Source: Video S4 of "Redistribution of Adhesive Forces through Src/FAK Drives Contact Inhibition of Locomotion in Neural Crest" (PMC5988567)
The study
The authors use cranial neural crest cells dissected from Xenopus laevis embryos and cultured on fibronectin to study contact inhibition of locomotion, in which a migrating cell stops moving in its former direction after colliding with another cell. They examine adhesions to the substrate, adhesions between cells, and forces.

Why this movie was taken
It follows cell-matrix adhesions live during a collision; no inhibitor or other perturbation is mentioned. It is a zoom on the region where two cells meet. Four panels, left to right: membrane RFP (cell membrane, grey), GFP-FAK (focal adhesion kinase, a component of cell-matrix adhesions, grey), merge (membrane red, FAK green), and transmitted light (labelled bright field; the caption says phase contrast). Brightness and contrast were optimised for the top cell. Confocal, 63x objective, one frame every 30 s; the printed clock (min:s) runs from -01:00 to 04:00, with 0 the first contact. Some frames in the file are repeats. No scale bar is given.

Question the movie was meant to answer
How do cell-matrix adhesions behave, near the contact and elsewhere in the cell, before and after two cells meet?

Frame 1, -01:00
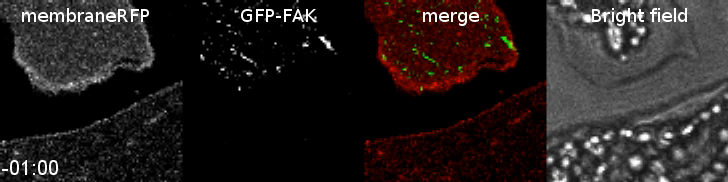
Two cranial neural crest cells are about to collide on fibronectin, and the upper one is still spread toward its neighbour with free substrate between them. Such a cell normally advances by pushing out a thin, actin-driven lamellipodium. Integrins under it bind fibronectin and recruit FAK and other proteins into small adhesions, which either turn over or mature under actomyosin tension, giving the cell traction. From other work, neural crest cells that touch form transient N-cadherin junctions, lose protrusions at the contact and repolarise away. The experiment asks what happens to the matrix adhesions meanwhile, at the contact and elsewhere.

In the upper cell, membrane RFP outlines a broad, flat sheet with a bright, slightly ruffled margin, and transmitted light shows it largely free of the refractile granules, probably yolk platelets, clustered further back. GFP-FAK marks many separate small adhesions, one very near the margin facing the neighbour, plus a few elongated ones, the largest at a lateral corner, probably bearing more tension. The lower cell presents a smooth edge with granules packed close behind it. Its adhesions cannot be judged, because contrast was set for the upper cell. One frame cannot show the speed of approach, but this FAK pattern is the pre-contact baseline.

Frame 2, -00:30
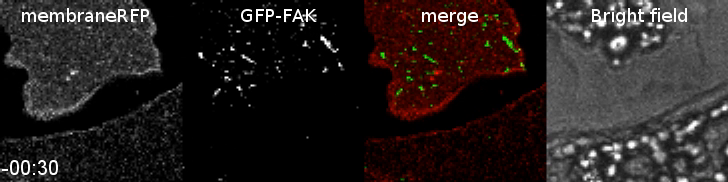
The upper cell is driving this collision: in 30 s it pushes a broad lobe toward its neighbour, closing about two thirds of the gap ahead of it, while the lower cell's edge barely moves. One flank of the upper cell stays in place and becomes a notch beside the lobe, so this is local protrusion, probably Arp2/3-driven actin assembly, rather than the whole cell sliding forward. The lateral corner, which was the part closest to the neighbour, advances less. The lobe remains free of granules, as expected for a thin lamella.

The GFP-FAK adhesions stay fixed to the substrate as the margin moves past them. The adhesion that lay almost at the edge now sits well inside the lobe, at the same spot and larger, consistent with growth under actomyosin tension. New FAK clusters have formed on freshly covered fibronectin, with only small, faint ones near the leading margin. The elongated adhesions at the lateral corner and further back persist. Before any touch, then, the front is still building matrix adhesions toward the other cell.

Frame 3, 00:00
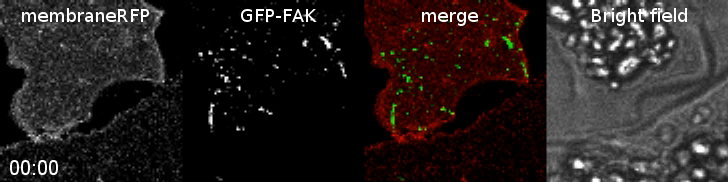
The two cells have now touched: the upper cell's lobe has crossed the remaining gap to its neighbour. Membrane RFP is brightest where they meet, as expected if two membranes overlap or ruffle together, though this marker cannot show whether N-cadherin junctions have formed. The upper cell's lateral corner also nearly meets the lower cell, whose edge has advanced there, leaving a pocket of bare substrate between the two sites.

The upper cell has not dismantled its matrix adhesions at first touch. Along one flank of the lobe, GFP-FAK now marks a long adhesion aligned with the advance, reaching from a previously faint spot almost to the contact. Such rapid elongation probably reflects actomyosin pulling along actin bundles. Smaller new clusters sit just behind the contact and at the lobe's other flank. Further back, some older adhesions persist while an elongated one has broken into faint remnants, so turnover continues. Any contact-induced loss must come later.

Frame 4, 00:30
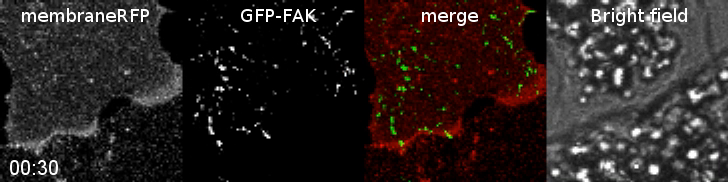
The upper cell is spreading beneath its neighbour rather than retreating. In transmitted light the neighbour's edge and granules now lie on the upper cell's side of the RFP-marked front, most clearly at the lateral corner, so the thin lamella, with its adhesions on the substrate, probably runs under the neighbour's thicker body. Overlap of colliding lamellae is known from other contact-inhibition collisions (PMC4761371). The corner has made a second broad contact, shrinking the pocket of bare substrate, and the notch beside the first lobe has filled in. The neighbour's body has probably also pressed forward, although a focus shift could exaggerate its granules' approach. The broad, bright membrane RFP band at the corner fits ruffling or overlapping membranes.

GFP-FAK shows remodelling, not wholesale loss. At the lateral corner, the large adhesion has thinned and broken up, and scattered smaller clusters have replaced the edge-hugging streak, probably because the newly protruding edge redistributes tension. The bright band itself holds little FAK. At the first contact, the long flank adhesion persists and clusters still form close to the boundary, one of them elongating. Contact-induced disassembly is not yet evident here.

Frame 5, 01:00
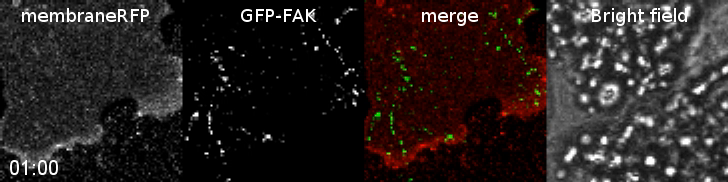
The upper cell is still advancing after a minute of contact, but some adhesions nearest the first contact are starting to weaken. Its lobe has crept further under the neighbour, and its lateral margin has spread outward. The pocket between the two contacts remains uncovered by the upper cell but is no longer clearly bare, because faint RFP speckle like the neighbour's has appeared in it. Membrane RFP at the lateral contact has become a broader, dimmer zone, perhaps as ruffles flatten.

The long flank adhesion has thinned into a beaded line of GFP-FAK, a sign of partial disassembly or falling tension. New FAK clusters nevertheless appear beside it, close to the lobe's advanced edge and within the lateral overlap, so assembly continues there; the formerly elongating adhesion is now a compact spot. Many older adhesions in the lamella's interior have also shrunk, so contact-specific loss is not yet shown, and a focus shift could dim some spots.

In transmitted light, the upper cell's granules now lie nearer the boundary, perhaps as thicker cytoplasm moves forward behind the lamella, although refocusing could also reveal them.

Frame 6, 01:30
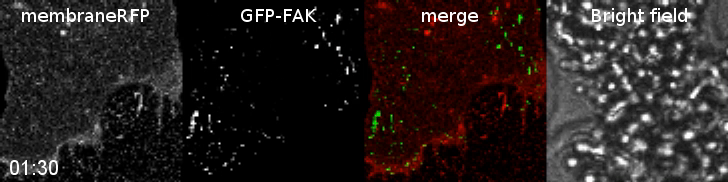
The upper cell now does two things at once: it withdraws at the lateral contact while the front of its first lobe still advances. At the corner the membrane RFP edge has pulled back, widening the gap between the two contacts, and thin strands cross the vacated area, probably retraction fibres still held to fibronectin or to the neighbour, although ruffles of the lower cell could look similar. The lobe's front has pushed a little further, its inner side has held still, and the corner's free margin has spread outward. The gap now carries the lower cell's weak RFP speckle and its granules. Because that cell already overlapped the lamella here, the retreat probably uncovers it, and it need not have followed.

Matrix adhesions change differently by region. GFP-FAK clusters at the withdrawing corner have dwindled, and those along the lobe's inner side are down to small puncta although the edge there has not moved. About half of the beaded flank adhesion has gone, and the lamella's interior has lost most of its clusters. Yet fresh puncta line the advancing lobe front, adhesions behind the corner hold, and a large cluster has built up on the lobe's outer flank. Loss is therefore not confined to the contact, nor uniform along it. Tension may be shifting to the remaining sites.

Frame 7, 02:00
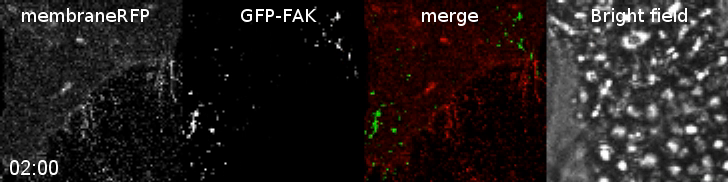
The upper cell's withdrawal has spread to the first contact, so most of its front is now letting go. Over 30 s the lobe's inner side has pulled back, and its membrane RFP edge, lobed before, now runs as a concave arc between the lobe's tip and the lateral corner. Contractile actin under tension between remaining anchor points would probably give this shape. Fine RFP strands trail from the edge at both former contacts, strengthening the retraction-fibre reading.

GFP-FAK has nearly vanished from the lobe's withdrawn inner side and from the vacated corner, while a scatter of small puncta remains toward the lobe's tip. The large outer-flank cluster and the group behind the corner persist, so loss remains regional, although the lamella's interior has also become sparse. Along the inner side, adhesions had already dwindled while the edge still held, so disassembly there began before withdrawal; this order fits weakened anchorage permitting retraction but does not prove it. Granules fill the vacated region, probably within the overlapping lower cell.

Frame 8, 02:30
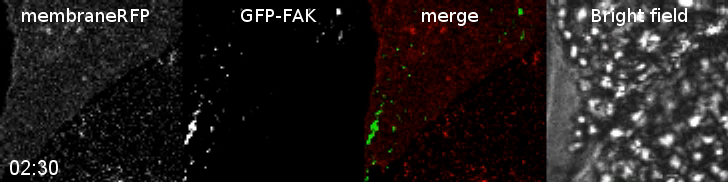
The upper cell keeps withdrawing, now from both ends of its arc, while the middle holds its place. The lobe's inner side and tip and the lateral corner have all pulled back, so the concave edge has straightened without re-advancing. This is what released end anchors would give if tension keeps the edge taut. Below the lobe's tip, a dark wedge without membrane RFP or granules has begun to open between the cells, probably bare substrate. Most trailing RFP strands have gone, leaving remnants near the corner, so the remaining tethers have probably released.

The straightened edge has almost no GFP-FAK, so the matrix adhesions lost from the contact have not been rebuilt. On the lobe's outer flank, by contrast, the large cluster has lengthened into a bright streak along the free margin, probably maturing under greater tension, while the margin above it has drawn inward. The group behind the lateral corner has shrunk to a few compact spots, so anchorage now concentrates at the outer flank, and loss is not strictly confined to the contact.

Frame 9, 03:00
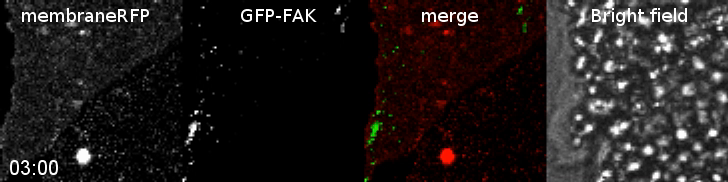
The upper cell's front has almost stalled, with withdrawal continuing mainly at the lobe's tip. The middle of its membrane RFP edge and the lateral corner barely move, whereas the tip pulls back and the wedge of probably bare substrate between it and the neighbour roughly doubles. The lobe's inner side seems to bulge outward slightly, which leaves a small indentation beside it. This bulge carries no new adhesions: GFP-FAK remains almost absent along the former contact.

Away from the contact, anchorage is being rearranged more than lost. The outer-flank FAK streak has broken into a broad main piece and smaller ones, but its total signal is about unchanged, so it is fragmenting rather than disassembling. The group behind the corner also keeps its amount as two compact spots, while the puncta near the lobe's tip have thinned out with the retreat. The free margin has drawn slightly inward beside the streak.

A bright, round RFP body without FAK has appeared over the neighbour's side. It could be a large vesicle, shed membrane or floating debris; its origin was not captured. Granules have rearranged, but refocusing may contribute.

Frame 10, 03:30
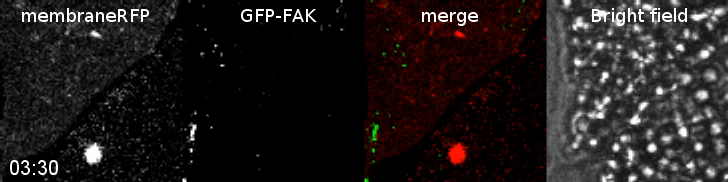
The upper cell is withdrawing further at both ends of its former contact. Its lateral corner has pulled back sharply, so the membrane RFP edge now bends away there, and the lobe's tip has shortened slightly. Between them the edge barely moves but its indentation has smoothed out, as expected if tension pulls it taut once protruding ends release. The cells are probably separating: the bare wedge beyond the lobe's tip has widened again, and a narrow band with little RFP speckle now runs along the rest of the boundary, although the weakly labelled neighbour makes that band less certain.

GFP-FAK fits this loss of anchorage: only faint spots remain at the corner, and the outer-flank streak has become thinner and patchier without moving much. The former contact has gained no adhesions.

The free margin above the streak has instead spread outward, reversing its earlier inward draw, with small FAK clusters behind it. This could be the start of repolarisation away from contact, but one interval cannot establish that. Granules have shifted substantially, probably through cytoplasmic movement and some refocusing.

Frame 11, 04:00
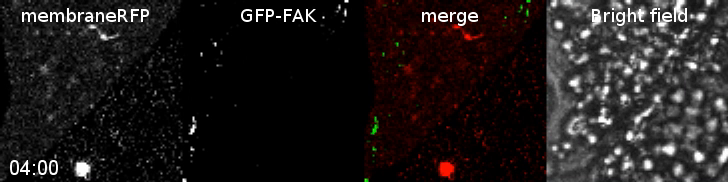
The upper cell's former front now moves in opposite directions along its length. The membrane RFP edge from the lobe's tip to about its middle has re-advanced slightly, while the lateral corner has pulled back a little more. The bare wedge beyond the tip has therefore more than halved and the clearer band beside the lobe has narrowed, but the dark gap at the corner has grown. Separation is thus uneven and not complete. GFP-FAK has not returned to the advancing stretch, so this small move has not rebuilt the matrix adhesions.

Anchorage elsewhere is also mixed. FAK clusters behind the lateral corner are brighter and more numerous, probably from renewed assembly, while the outer-flank streak keeps its length but has lost more of its signal. Small clusters persist near the free margin, but that margin has drawn inward, so its earlier outward spread is not sustained repolarisation. Granules lie nearer it, perhaps because thicker cytoplasm moved there, or through refocusing.

A short RFP streak inside the upper cell has lengthened and curved, possibly a dorsal ruffle or membrane fold. The round RFP body has shifted, so it is not firmly anchored.

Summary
Neural crest cells crawl by pushing out actin-driven lamellipodia that grip fibronectin through integrin adhesions containing FAK. In other work, contact suppresses protrusion locally and repolarises the cells (PMC4761371). Here the upper cell protruded toward its neighbour from -01:00, built new FAK clusters on freshly covered substrate and touched at 00:00. Its adhesions survived first touch: one flank adhesion elongated, and by 00:30 the lamella had probably slid beneath the neighbour at two contacts, with clusters close to the boundary. At 01:00 the flank adhesion was breaking up while the lobe crept forward. At 01:30 the lateral corner withdrew, leaving thin strands, yet the lobe's front still advanced with fresh puncta. By 02:00 the lobe's inner side had withdrawn too, leaving a concave edge that straightened at 02:30 as its ends pulled back. Bare substrate probably opened beyond the lobe's tip until 03:30, then partly closed as that stretch re-advanced, while the corner kept retreating. An outer-flank FAK cluster grew into a streak by 02:30, fragmented at 03:00 and declined from 03:30. At 04:00 the former contact still lacked adhesions, separation was incomplete, and the upper cell showed no sustained repolarisation.

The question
The movie answers this partly. Before contact, the upper cell's adhesions form and enlarge behind its advancing front (-01:00 to 00:00). After contact they persist for about a minute. Along the first contact's inner side, displayed FAK then falls by about three quarters between 00:30 and 01:30 while the edge holds, and nearly disappears as it withdraws at 02:00. It does not return by 04:00, even where the edge re-advances. Loss is not exclusive to the contact: the lamella's interior is depleted over the same period, and the lobe's tip keeps small puncta longer. The free flanks differ. The outer-flank cluster grows from 01:00 to 02:30 and weakens at 03:30; the group behind the corner shrinks at 02:30 and 03:30, then partly recovers at 04:00. FAK loss along the inner side began before withdrawal, without proving cause. This is one cell, and the neighbour's adhesions are unreadable. Membrane RFP also dims by about half, so bleaching or focus drift may exaggerate the loss of faint adhesions, but the simultaneous growth on the flank argues against imaging alone.

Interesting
1. As contact and interior adhesions disappear, FAK builds up on the outer flank (01:30) and forms a streak (02:30). Tension may shift to remaining anchors. The build-up is clear, the cause uncertain. In other neural crest work, large adhesions and high vinculin tension lie at free edges (PMC4552721). Traction-force microscopy with labelled FAK, or laser cutting at the contact, could test it.

2. The lateral corner, which made its broad contact later, withdraws first (01:30), while the earlier lobe is still advancing. Local anchorage or cell-cell adhesion may set release time more than contact duration. I am moderately sure of the order, not the explanation. Imaging N-cadherin and FAK together over many collisions, with faster frames, would test it.

3. From 00:30 the neighbour's granules lie over ground the upper cell's RFP sheet still covers, so the lamella probably reaches beneath the neighbour. The neighbour's speckle in the vacated area may then be mostly uncovered by the retreat, not evidence that this cell follows. Confidence in the overlap is moderate, because refocusing alters granules and there is no z-section. Differently coloured membrane labels and z-stacks would resolve it.

